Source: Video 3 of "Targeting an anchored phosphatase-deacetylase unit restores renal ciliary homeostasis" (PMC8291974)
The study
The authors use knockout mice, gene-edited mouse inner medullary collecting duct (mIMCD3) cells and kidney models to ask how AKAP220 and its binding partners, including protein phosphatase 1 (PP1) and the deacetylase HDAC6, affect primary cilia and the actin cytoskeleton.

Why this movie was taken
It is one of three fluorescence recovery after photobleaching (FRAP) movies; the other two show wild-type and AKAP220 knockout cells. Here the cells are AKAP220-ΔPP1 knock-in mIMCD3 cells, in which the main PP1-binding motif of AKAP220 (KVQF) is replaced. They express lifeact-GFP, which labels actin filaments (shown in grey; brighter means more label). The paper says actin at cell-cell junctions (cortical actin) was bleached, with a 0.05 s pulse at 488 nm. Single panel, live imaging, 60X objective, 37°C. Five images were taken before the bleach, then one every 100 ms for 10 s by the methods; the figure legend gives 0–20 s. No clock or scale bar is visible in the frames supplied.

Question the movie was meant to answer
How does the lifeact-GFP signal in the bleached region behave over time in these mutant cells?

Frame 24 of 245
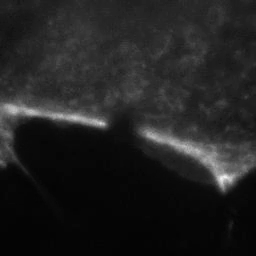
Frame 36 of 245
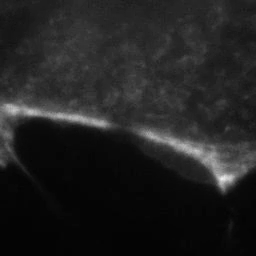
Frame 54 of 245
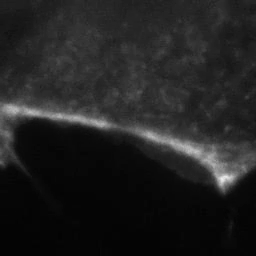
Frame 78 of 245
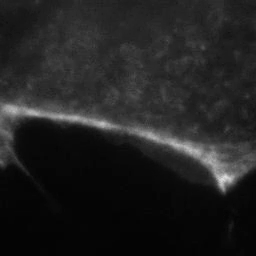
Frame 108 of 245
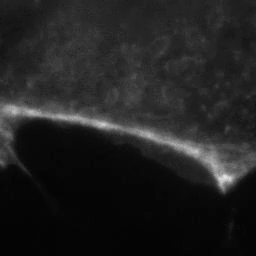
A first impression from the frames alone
The belt gets its own pre-bleach pattern back: patch and thin stretch return in the same places. Seen: the pulse removes most label from a short segment and part of the brightest patch. The patch then regains its peak at the same position along the belt, and the thinner stretch beside it is also where it was in frames 1-19. The middle of the gap brightens along with its ends, with no front moving in from the flanks. Known: lifeact binds filaments reversibly and fast, while bundled actin often turns over more slowly. Inference: the filament arrangement persists as a template and the movie mostly reads probe rebinding, so slower recovery in a mutant need not mean slower actin turnover.

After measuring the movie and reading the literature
Bleached actin-belt label refills its old pattern
In three of three cells filmed, the label bleached from an actin belt came back in its old bright and thin places within seconds, partly by spreading sideways along the belt, as a loosely attached label would do; whether the actin itself was also being replaced was not tested.

A cell edge carrying a belt of actin filaments was labelled with lifeact-GFP, a short peptide that binds filaments, and a spot was bleached. The first reader saw the belt regain its own pattern and argued that filaments stay while the label swaps.

What was not tested comes first: no movie contains labelled actin or a filament-stabilising drug, so the cause is inferred, and there is one cell per genotype.

The pattern returns in three of three movies, but only the knockout movie is decisive. There, several fine peaks inside the bleached gap return in register (0.99, against at most 0.56 for shifted windows). In the mutant movie the bright patch and thin stretch return within 1 and 2 px, but the thin stretch sits at the bleach centre, the patch kept two thirds of its label, and the correlation does not beat shifted windows (0.79 against 0.91). Newly recovered label alone matches the old pattern less well, especially in wild type (0.36). The mutant's centre ends at 0.86-0.90 of its starting level.

The claim of no front is half right. In the mutant no label slides along the belt, and planted sliding would have been found. Wild type shows a small unexplained drift. Yet the dip widens in three of three, and the mutant's patch stays dim for four further images while the centre quadruples. Local exchange plus sideways spreading fits far better than a dip fading in place in mutant and knockout (7.4 against 48.5; 4.8 against 29.5), modestly in wild type (11.1 against 19.2), and still above noise in all.

The likeliest account is a loosely bound probe that hops off, drifts and rebinds, with fresh probe from the cytosol. The cytosol leads the belt in two of three movies, not in wild type. Elsewhere LifeAct recovers in 0.47 s in lamellipodia and no differently on stress fibres, while a tight actin dye takes minutes. Recovery here seems slower than that, and GFP-actin at another leading edge recovers with a 4 s time constant, so some actin turnover remains possible.

For the source this is a caution, not a refutation. It used lifeact-GFP but calls it Actin-GFP in text and figure, and concludes that filament dynamics change. Its mutants also have more cortical actin, so extra binding sites could slow refilling (inference). The text swaps the half-times plotted in Fig. 4R, and all three bleached belts border apparently empty space.

The phenomenon is ordinary; only its spatial description in these cells is new. GFP-actin FRAP with and without jasplakinolide, at several bleach sizes, would settle it.

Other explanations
(1) Actin turnover in place with a kept arrangement: about 20% as main process. For: GFP-actin at a cancer-cell leading edge recovers with tau 4 s, mobile fraction 71%, blocked by cytochalasin D; pattern return does not exclude it. Against: sideways spreading (3 of 3) is easier for a mobile probe, though diffusing actin monomer could also spread. (2) Pure local rebinding without lateral exchange: rejected as a full account in main and KO, weakly in WT. (3) Sliding of labelled filaments: under 5% for main and KO (planted flows are detected); the WT apparent drift of -0.58 px/image is unexplained and may be uneven recovery of its two flanks. (4) Unbleached residue, bleach-dip overlap and display normalisation: explain part of the patch and thin stretch in the main movie, not the KO pattern or a centre rising from 0.10 to 0.90. (5) Out-of-focus cytosol: may add to the early rise; not separated.

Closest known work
Nearest, opened: PMC10976963, LifeAct FRAP half-time 0.47 s, alike on stress fibres and lamellipodia, SiR-actin far slower. Same: recovery reports probe turnover. Different: U2OS, mCherry; no along-fibre pattern or spreading seen in the passages read. Opened: PMC9878614, LifeAct-14-EGFP binds transiently, low micromolar affinity, no in-vivo rates. Opened: PMC3895011, GFP-actin leading edge, tau 4 s; supports the rival. Opened: PMC9639824, stress-fibre actin FRAP over 900 s with flow and exchange. Abstract only: PMC6451077, pixel-based diffusion-plus-binding FRAP model. Two likely closer papers (original Lifeact; probe convection), recalled from memory, were not in the collection. Left as new: only the spatial description in these three cells.

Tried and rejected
Fine-pattern correlation as proof in the main movie (null reaches 0.91). Pattern of increments (mixed: 0.36-0.79 late, -0.16 to 0.80 early). Late Gaussian-width fits (unstable). Flank dimming alone (not significant, absent in WT and KO). Cytosol-leads-belt as a general sign (fails in WT). Pure reaction, pure spreading. Conversion to um2/s (scale and interval not verified).

